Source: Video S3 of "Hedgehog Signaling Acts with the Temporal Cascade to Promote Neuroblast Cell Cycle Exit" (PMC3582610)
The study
The authors ask what Hedgehog (Hh) signalling does in neuroblasts (neural stem cells) of the Drosophila larval and pupal central brain, using mutant clones, staining and live imaging. A neuroblast divides asymmetrically into a large daughter that stays a neuroblast and a small ganglion mother cell (GMC).

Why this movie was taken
It belongs to a set of live recordings of wild-type, ptcS2 and smoIA3 neuroblasts used to measure cell cycle length. This one is a neuroblast mutant for ptcS2, a loss-of-function patched allele that leaves Hh signalling constitutively on, in a brain dissected from a larva 72 h after hatching and kept in culture at 25°C. Red: histone-RFP (chromatin). Green: CD8-GFP (membrane marker that labels the mutant clone). Single panel, confocal; z-stacks (2–4 µm steps) were taken every 5 min. The printed clock (apparently h:min:s) runs from -20 min to 5 h 25 min; what time zero marks is not stated. No scale is given. Cycle length was timed from one cleavage furrow to the next.

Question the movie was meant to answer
When does this mutant neuroblast divide, and how long is its cell cycle?

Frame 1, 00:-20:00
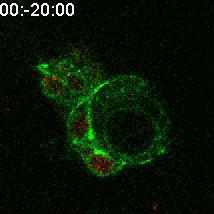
The large cell is a ptcS2 neuroblast, and the small cells pressed against one side of it are probably its recent GMCs and their progeny. CD8-GFP marks them all as one mutant clone. In a normal larval brain, a neuroblast grows, polarises its cortex and divides unequally: it keeps most of the cytoplasm, while the GMC receives fate determinants and typically divides once more to give neurons or glia. Patched normally holds Smoothened inactive; without it, Hh signalling stays on. The experiment asks how this affects the neuroblast's cycle, timed from one cleavage furrow to the next.

The neuroblast is now in interphase, or at least not yet visibly in mitosis. It is rounded, has no furrow, and keeps a large round nucleus, from which CD8-GFP is excluded. Histone-RFP is very faint and diffuse there, with no condensed chromosomes or plate. The small cells' nuclei look brighter, probably because similar amounts of DNA are packed into far less volume, although reporter level or focal depth could contribute. CD8-GFP is strongest where the neuroblast meets these cells, as expected where two membranes lie together. The daughters' clustering suggests earlier divisions budded toward this side. One frame cannot distinguish G1 from G2.

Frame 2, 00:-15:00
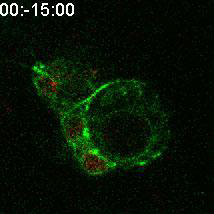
The ptcS2 neuroblast stays in interphase over these five minutes, with no sign yet of mitotic entry. Its large nucleus still excludes CD8-GFP and has a fairly distinct edge, so the nuclear envelope is probably intact. Histone-RFP remains faint and spread out rather than gathering into condensed chromosomes. CD8-GFP also marks the cytoplasm around the nucleus, with a few brighter spots, probably newly made protein in ER and Golgi or protein in endosomes. No furrow has formed, so timing of the cycle cannot start here.

The small cells keep their contact with the neuroblast. Their outlines and the membrane between them and the neuroblast look slightly different, and histone-RFP is patchier in the most distant cell. A small drift in the optical section could explain both, so I would not call this a GMC entering mitosis. Constitutive Hh signalling cannot be judged from so short an interval.

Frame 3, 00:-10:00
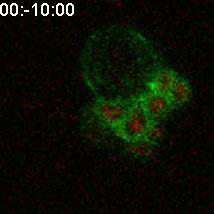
The ptcS2 neuroblast is not shown at this moment, so its state at -10 min is unknown. The cells in view belong to another animal: they match, cell for cell, the final view of the companion smoIA3 recording, and share nothing with the ptcS2 clone five minutes earlier. This view was most likely inserted by mistake when the movie was assembled. The abrupt change in the number and arrangement of cells is therefore neither migration nor birth, and the softer nuclear edge says nothing about mitotic entry in the ptcS2 cell.

What it does show is a lineage in which Smoothened is mutated, so Hh signalling should be off. That neuroblast has no furrow and no compact histone-RFP, and at least five small histone-RFP nuclei cap one side of it, consistent with repeated budding toward that side. For the ptcS2 neuroblast, the last reliable view is the intact, rimmed nucleus at -15 min.

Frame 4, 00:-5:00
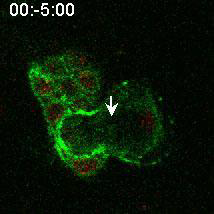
The ptcS2 neuroblast is now dividing: it has elongated and a cleavage furrow is pinching it into two unequal lobes. CD8-GFP outlines the waist at the authors' arrow, but no membrane crosses it yet, so cytokinesis is incomplete. Compact histone-RFP lies near the far pole of the larger lobe, with only a faint trace in the smaller one, whose chromatin may be mostly out of plane. This fits late anaphase or early telophase: the spindle has separated the chromosomes, and an actomyosin ring is probably constricting between them. The smaller lobe, nestled among the earlier progeny, is probably the future GMC. Its strong CD8-GFP rim probably includes neighbours' membranes.

The clone lies where it did at -15 min, with the same progeny around it, so this is the same neuroblast. Its nucleus was still rimmed then, so the nuclear barrier opened, the chromosomes aligned and anaphase began within the last ten minutes. That is an ordinary pace: in other larval neuroblasts nuclear pores come apart about 5.5 minutes before anaphase (PMC8491657). Mitosis itself is therefore not visibly slowed. This furrow can start the timing of the cycle; the next one will end it.

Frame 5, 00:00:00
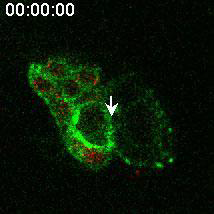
The ptcS2 neuroblast has now partitioned itself into two unequal daughters. CD8-GFP runs across the former waist at the arrow, where the two lobes were still open to each other five minutes ago, so the contractile ring has probably pulled the membrane most or all of the way in. The partition is fainter toward its upper end, and a narrow midbody bridge would not be resolved here, so final abscission cannot be claimed. The smaller daughter, presumably the new GMC, has rounded up against the older progeny; the larger one should remain the neuroblast. Constitutive Hh signalling therefore has not abolished unequal division here.

The compact histone-RFP in the neuroblast is no longer visible, and neither daughter shows a clear chromatin mass. The chromosomes may be decondensing as nuclei re-form, but they may also lie outside this plane. The clock's zero coincides with this closure, so the authors probably time the cycle from here.

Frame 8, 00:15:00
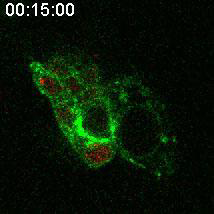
The ptcS2 neuroblast has left mitosis and re-entered interphase. Within 5 minutes of furrow closure, a large round zone that excludes CD8-GFP became sharply outlined inside it, so the nuclear barrier has probably re-formed. It is about as wide at 0:05 as at 0:15, so most of its expansion was already over, as in other larval neuroblasts, where nuclear size settles about 8 minutes after anaphase begins (PMC8491657). Histone-RFP stays faint and diffuse there, which favours decondensation over the chromosomes simply lying out of plane. The presumed GMC also has a dark, rounded centre, much smaller than the neuroblast's nucleus. In wild type this difference arises partly because the neuroblast keeps most of the spare nuclear membrane (PMC8491657).

The two daughters stay pressed together. CD8-GFP on their shared boundary has gathered into a brighter stretch that persists from 5 minutes on, perhaps paired membranes or membrane around a midbody; abscission remains unresolved. The GMC's narrower outline may reflect packing against older progeny or a slightly different section.

Those older cells keep interphase-like nuclei, with no clear division. The neuroblast's next cycle is under way, but its length is still unknown.

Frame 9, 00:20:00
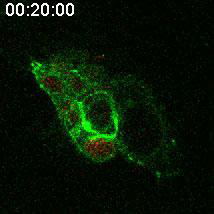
The new GMC, still presumed from its birth position, now reads as a separate cell. CD8-GFP runs around nearly its whole outline, including the end away from the bright older progeny nucleus, where the border was vague five minutes ago. This fits a completed partition, but the section has probably shifted slightly, since the neuroblast's membrane and bright spots faded together. A midbody bridge could still link the sisters unseen.

Inside the GMC, faint, scattered histone-RFP fills a rounded nucleus, consistent with decondensed interphase chromatin. It is much dimmer than in the adjacent older cell. That neighbour may have accumulated more tagged histone or lie better in focus, so the difference does not give relative DNA content.

The neuroblast remains in interphase, with a large CD8-GFP-poor nuclear region and neither condensed chromosomes nor a furrow. Twenty minutes after closure, its next division is not yet in sight.

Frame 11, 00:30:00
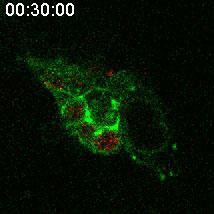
The ptcS2 neuroblast remains in interphase half an hour after furrow closure. Its large nuclear region still excludes CD8-GFP, and the cell has neither gathered condensed histone-RFP nor formed a furrow. It is probably making the RNA and protein needed for regrowth and, at some point, replicating its DNA, but these markers cannot show S phase.

The presumed GMC stays wedged between the neuroblast and older progeny. Its CD8-GFP rim, nearly continuous at 20 minutes, opens first on the progeny side and by 30 minutes is broken into bright patches, while fainter signal fills part of its previously dark centre. A section passing nearer the edge of its nucleus would explain this, especially as other progeny nuclei have come into clearer view; membrane remodelling at the contacts is possible. I would not infer that the cell has reopened or entered mitosis.

The brightest older progeny cell has coarser histone-RFP, but its nucleus remains rounded, without a metaphase plate.

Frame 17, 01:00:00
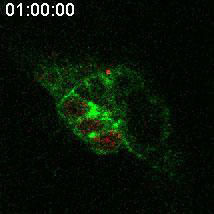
The ptcS2 neuroblast spends this half hour in interphase, so its cycle has now run at least an hour since furrow closure. Its large nuclear region stays free of CD8-GFP, and histone-RFP never condenses there. The cell is probably regrowing and may be replicating its DNA, but its faint, variable outline is no measure of growth.

The presumed GMC also shows no mitotic figure. Its rim, broken at 30 minutes, becomes a long, strong border with the neuroblast by 45 minutes and a broad arc by 55, then is largely lost at 60. Such reversals favour a changing section over membrane breakdown, supporting the earlier reading. The bright CD8-GFP patch where the GMC meets older progeny persists, probably because several membranes converge there.

Three older progeny keep separate, interphase-like nuclei. The brightest looks coarser at 55 minutes but forms no plate and looks more even again by 60. No new daughter is born.

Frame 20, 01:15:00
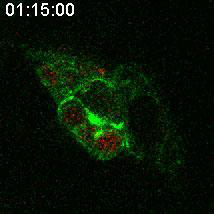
The ptcS2 neuroblast is still in interphase 75 minutes after furrow closure. Its nuclear region stays large and free of CD8-GFP, with no condensed histone-RFP and no furrow, so it is probably still growing and copying its DNA before the next mitosis, though neither process can be read from these markers.

The presumed GMC comes back into outline: CD8-GFP forms a border against the older progeny by 1:10 and a clear outer arc by 1:15, around a dark centre with only faint histone-RFP. The recovery supports the view that its rim was lost to a changing section rather than broken down. Its side toward the neuroblast remains poorly defined.

The brightest older progeny cell keeps a rounded, grainy nucleus without a plate. The middle nucleus fades while another, farther from the neuroblast, comes into view from 1:05. Without any visible mitosis, that is better explained by a shift in depth than by birth or death. The membrane-rich junction among these cells persists, probably as a stable site of contact.

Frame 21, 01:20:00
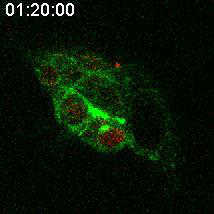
The ptcS2 neuroblast is still in interphase 80 minutes after furrow closure: its large nuclear region continues to exclude CD8-GFP, and it shows neither condensed histone-RFP nor a furrow. Its edge beyond the brightest progeny cell is easier to trace, but fainter elsewhere, so this is no evidence of growth or of rounding for mitosis.

The presumed GMC loses the crisp outer arc it had five minutes ago, and weak CD8-GFP now spreads over its formerly dark centre. A section grazing its nucleus and cutting its membrane obliquely would do this, as in the earlier reversals. The membrane-rich contact between the GMC and the older progeny persists and now reads as a longer band, probably the same paired membranes cut at a different angle.

The brightest progeny nucleus looks smoother and slightly more oval, but its histone-RFP still fills a broad area rather than a narrow plate, so I would not call it mitotic. The neighbouring progeny nucleus also stays rounded and grainy.

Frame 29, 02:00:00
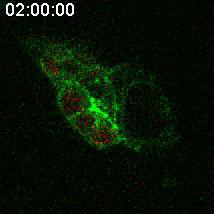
The ptcS2 neuroblast remains in interphase two hours after furrow closure, so its cycle is at least this long. CD8-GFP now rings a large, rounded nuclear region more clearly, implying an intact nuclear envelope; histone-RFP there is still too faint and spread out for mitotic chromosomes, and no furrow forms. The cell is probably still regrowing and preparing to divide, but the clearer outline could come from depth alone.

The presumed GMC has a crisp arc of membrane at 1:35, loses it by 1:40, and by 2:00 shows bright internal spots and a thin border facing the neuroblast. These spots may be endomembranes or contact membranes seen obliquely; without condensed chromosomes they do not indicate division.

The older progeny hold their membrane-rich junction. Their middle nucleus is distinct again by 2:00 without any visible mitosis, supporting the earlier view that it had shifted in depth rather than died. The brightest nucleus dims but forms no plate, so focus or bleaching is likelier than a cell-cycle change.

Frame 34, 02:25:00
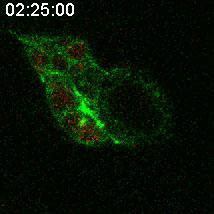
The ptcS2 neuroblast is still in interphase 2 h 25 min after furrow closure, so its cycle is at least that long. Its large nuclear region keeps excluding CD8-GFP, with no condensed histone-RFP and no furrow. The rim around the nucleus is clear at 2:05 and softer later, which a small change in depth explains better than envelope breakdown.

The presumed GMC's border with the neuroblast fades by 2:15, returns at 2:20 and is weak again by 2:25, so the two cells have not fused. The membrane-rich contact with the older progeny persists as a long band.

Farther from the neuroblast, several small interphase-like nuclei become distinct, probably older progeny entering the section, since none shows a mitotic figure. Beyond them CD8-GFP tapers into a thin process. In other larval lineages, neurons bundle their neurites on the side away from the neuroblast; this may be such a bundle, but its sharper appearance does not demonstrate outgrowth.

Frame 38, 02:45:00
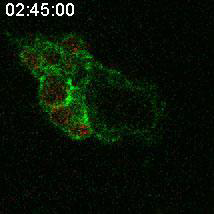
The ptcS2 neuroblast shows no furrow or condensed histone-RFP 2 h 45 min after furrow closure, so its cycle is at least that long. Through 2:40 a broad band of CD8-GFP-marked cytoplasm surrounds its large nuclear region, consistent with interphase. At 2:45 the cell looks more angular, and the dark region reaches closer to its edge with a less distinct rim. CD8-GFP is nevertheless kept out of that region as strongly as five minutes before, so the nuclear barrier has probably not opened, and a shifted section explains the change better than mitotic entry.

The presumed GMC's border with the neuroblast is visible from 2:30 to 2:40, then is hard to follow, another reversal that argues against fusion. The long membrane-rich contact resolves into separate patches, probably junctions where several cells meet rather than one continuous interface.

In the lowest progeny cell, histone-RFP forms a crescent at 2:30, spreads by 2:40 and looks compact at 2:45. That order does not fit steady mitotic condensation, and changing depth is likelier.

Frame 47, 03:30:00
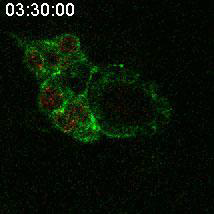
The ptcS2 neuroblast is still in interphase 3.5 h after furrow closure. A band of CD8-GFP-marked cytoplasm again surrounds its large, rounded nuclear region, with no condensed histone-RFP and no furrow, so the angular outline at 2:45 was not the start of mitosis. Cultured wild-type type I neuroblasts divide about every 1.3 h (PMC3832664), and in this study's own wild-type recording the arrows mark successive spindles 90 minutes apart. This cycle is therefore already more than twice as long, which would fit constitutive Hh signalling slowing it, although culture stress in this brain could contribute.

Between the neuroblast and older progeny, a wedge poor in CD8-GFP becomes outlined from about 2:55. It may be the presumed GMC's nuclear region or an unlabelled cell or gap, so I cannot follow the GMC with confidence.

The lowest progeny appear as two nuclei, then one broad oval at 3:00, then separate histone-RFP areas again. With no clear plate or separating chromosomes, overlapping cells at changing depth are likelier than division.

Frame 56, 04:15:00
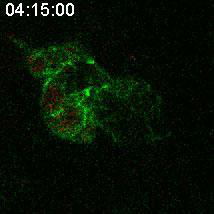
The ptcS2 neuroblast is probably entering mitosis. Its nuclear region stays round, sharply rimmed and free of CD8-GFP through 4:10, so the nuclear barrier is still closed then. Inside it, histone-RFP rises and turns patchy at 4:05 and gathers into a small compact mass at 4:10, about as bright as the separated chromosomes of the first division and unlike the preceding hours of interphase. Chromosomes condensing in prophase would do this, although stray bright specks also occur outside the cell. By 4:15 CD8-GFP spreads across the formerly dark centre, the expected next step when the barrier opens. In other larval neuroblasts nuclear membranes persist around the spindle but lose their pores (PMC8491657), so the CD8-GFP there may be remodelled envelope as well as cytoplasm.

The progeny also change appearance and the neuroblast looks smaller and ragged, so a section grazing the nucleus could contribute, and the compact mass is not seen again at 4:15. No furrow forms, so the cycle exceeds 4 h 15 min.

The CD8-GFP-poor wedge beside the neuroblast persists with a membrane border, so it is probably a cell rather than a passing gap, perhaps the GMC. Older progeny show no clear division.

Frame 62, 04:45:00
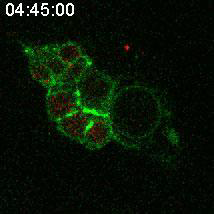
The ptcS2 neuroblast has probably completed its second division. Its nuclear centre stays filled with CD8-GFP through 4:25, when the authors' arrow first marks the cell. By 4:30 a shallow waist separates a larger, rounded lobe from a smaller one, and by 4:35 the membrane notches inward clearly at the arrow. No separating chromosomes are seen in this plane, so the call rests on the furrow, the chromatin gathering just before the nuclear edge was lost, and the return of a nucleus: by 4:40 a sharp CD8-GFP rim surrounds a nuclear region about a fifth narrower than at 4:10, and it is already wider by 4:45. A small new nucleus that expands fits mitotic exit, though depth also affects its width.

From furrow to furrow the cycle is therefore roughly 4.5 h, about three times that of wild type and consistent with, but not proof of, Hh slowing it. The smaller lobe, presumably a new GMC, lies opposite the older progeny, so the division axis may have turned. Cytoplasm already bulged toward that side from about 3:40, so part of the lobe could be that bulge.

The wedge beside the neuroblast now shows a round nucleus with faint histone-RFP, confirming it as a cell, probably the first GMC, still undivided.

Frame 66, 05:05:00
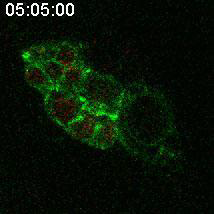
The ptcS2 neuroblast has settled into the interphase of its next cycle, about half an hour after its second furrow. CD8-GFP rings a large, round nuclear region through 5:00, with no condensed histone-RFP or new furrow, so the nuclear envelope is probably intact. The rim softens at 5:05, but one such frame at 2:45 led nowhere.

The smaller lobe opposite the older progeny, presumably the second GMC, is less certain. It appears as a membrane patch, then a faint outline at 4:50, then scattered spots around small dark areas by 5:05, and never shows a clear nucleus. It may lie mostly outside this plane, so the roughly 4.5 h cycle still rests mainly on the furrow itself.

The probable first GMC keeps a round nucleus with faint histone-RFP and has not visibly divided some five hours after birth. Older progeny also stay in interphase; their brightest shared membrane looks patchier, as in earlier reversals.

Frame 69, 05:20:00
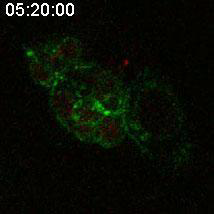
The ptcS2 neuroblast remains in interphase about 50 minutes after its second furrow, with no new division. At 5:10 CD8-GFP again forms a sharp band around its large, round nuclear region, so the softening at 5:05 was not envelope breakdown. The band is weaker by 5:20, but CD8-GFP and histone-RFP drop together across the whole clone and the empty background shifts too, so the image was recorded or displayed differently and the cell itself need not have changed.

The presumed second GMC still shows no nucleus, only faint membrane beyond the neuroblast's far edge, so its fate cannot be followed here.

The probable first GMC loses its clear dark centre at 5:15 as CD8-GFP spreads into it and a bright arc marks its neuroblast side. Envelope breakdown could do this, but without condensed histone-RFP a grazing section is likelier. In the largest older progeny cell, histone-RFP splits into two clumps at 5:10, then looks rounded again at 5:15, an order that does not fit division.

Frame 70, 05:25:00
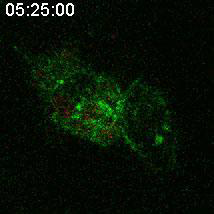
The ptcS2 neuroblast shows no third division by the end of the recording, about 55 minutes after its second furrow. Its interior remains poor in CD8-GFP, with no condensed histone-RFP and no furrow, so it is probably still in interphase, although its nuclear rim is now too vague to confirm an intact envelope. Its border with the progeny reads more clearly, while the progeny nuclei blur together; such a change across the whole clone suggests a shifted section rather than coordinated remodelling.

A round, bright CD8-GFP body appears near the neuroblast's far edge, close to the presumed second GMC. It may be an endosome or Golgi cluster, or membrane between the sisters seen obliquely; one frame cannot decide. The probable first GMC can no longer be outlined, and its division was never seen.

The movie therefore gives one complete cycle of roughly 4.5 h, furrow to furrow. The study's companion recordings make a useful contrast: their arrows mark divisions about 90 minutes apart in a wild-type neuroblast and about 55 minutes apart in a smoIA3 one. That order fits Hh signalling slowing the cycle, but one cell of each genotype cannot establish it.

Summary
A neuroblast renews itself by dividing unequally, then regrows before dividing again. Normally Patched holds Smoothened inactive; this ptcS2 clone lacks that brake, so Hh signalling stays on. The neuroblast still had a rimmed nucleus at -20 and -15 min. The view at -10 min shows another cell, the end of the companion smoIA3 recording, and tells us nothing about this one. A furrow split the ptcS2 neuroblast unequally at -5 min, and membrane crossed the waist by 0:00. The clone had not moved, so it is the same cell, and it went from closed nucleus to furrow within ten minutes.

By 0:05 a large CD8-GFP-free nucleus had re-formed, and the presumed GMC lay against older progeny. The neuroblast then stayed in interphase until about 4:00, probably regrowing and replicating its DNA, though these markers show neither. Histone-RFP became patchy and compact inside the still-rimmed nucleus at 4:05 to 4:10, probably chromosomes condensing. The nuclear region filled with CD8-GFP from 4:15 to 4:25, a waist appeared at 4:30 and was clear by 4:35, and a smaller rimmed nucleus was back by 4:40. No third division followed by 5:25. Progeny showed no clear division; most of their changes fit shifting depth.

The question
The movie largely answers this. The neuroblast divides at about -5 to 0 min and probably again at about 4:30, giving one cycle of roughly 4.5 h (4 h 30 min between the authors' first arrows, about 4 h 35 min between first visible furrows). The first division is clear: furrow at -5:00, partition at 0:00. The second rests on a sequence rather than one view: chromatin gathering at 4:10, nuclear edge lost at 4:15, waist at 4:30 to 4:35 under the authors' arrow, nuclear rim at 4:40. Separating chromosomes and a clear second daughter nucleus were not seen. Interphase views between, such as 1:20 and 3:30, show no intervening division.

The cycle is about three times that of wild type: cultured type I neuroblasts divide about every 1.3 h (PMC3832664), and arrows in the companion wild-type and smoIA3 recordings mark divisions about 90 and 55 minutes apart. The order fits Hh slowing the cycle, but one cell of each genotype cannot establish it.

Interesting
The second furrow lay opposite the older progeny, whereas the first daughter was born among them. Wild-type larval neuroblasts keep successive axes within about 24 degrees on average, guided partly by the last-born GMC (PMC6138640), so a reversal would be striking. The neuroblast may have lost that cue during its long interphase, the cells may have rotated, or the lobe may include cytoplasm that already bulged there from 3:40. Confidence is low. Imaging aPKC, Miranda and centrosomes in 3D over successive divisions, in ptcS2 and wild type, would test this.

The probable first GMC was not seen to divide in about five hours. Wild-type GMCs of type I lineages divide about 4.2 h after birth in culture (PMC3832664), so this is only slightly late and need not mean a prolonged cycle or direct differentiation. Confidence is low, because its identity was lost at times. Longer tracking with nuclear Prospero and a FUCCI reporter would tell.

The neuroblast spent nearly all its cycle with a large, closed nucleus, and its first mitosis ran from rimmed nucleus to furrow in at most ten minutes, so the delay probably lies before mitosis. Confidence is moderate for the long interphase, but none is possible for G1 versus G2. FUCCI or PCNA-GFP imaging, with EdU pulses, would place the delay; many wild-type and smoIA3 neuroblasts would test its dependence on Hh.

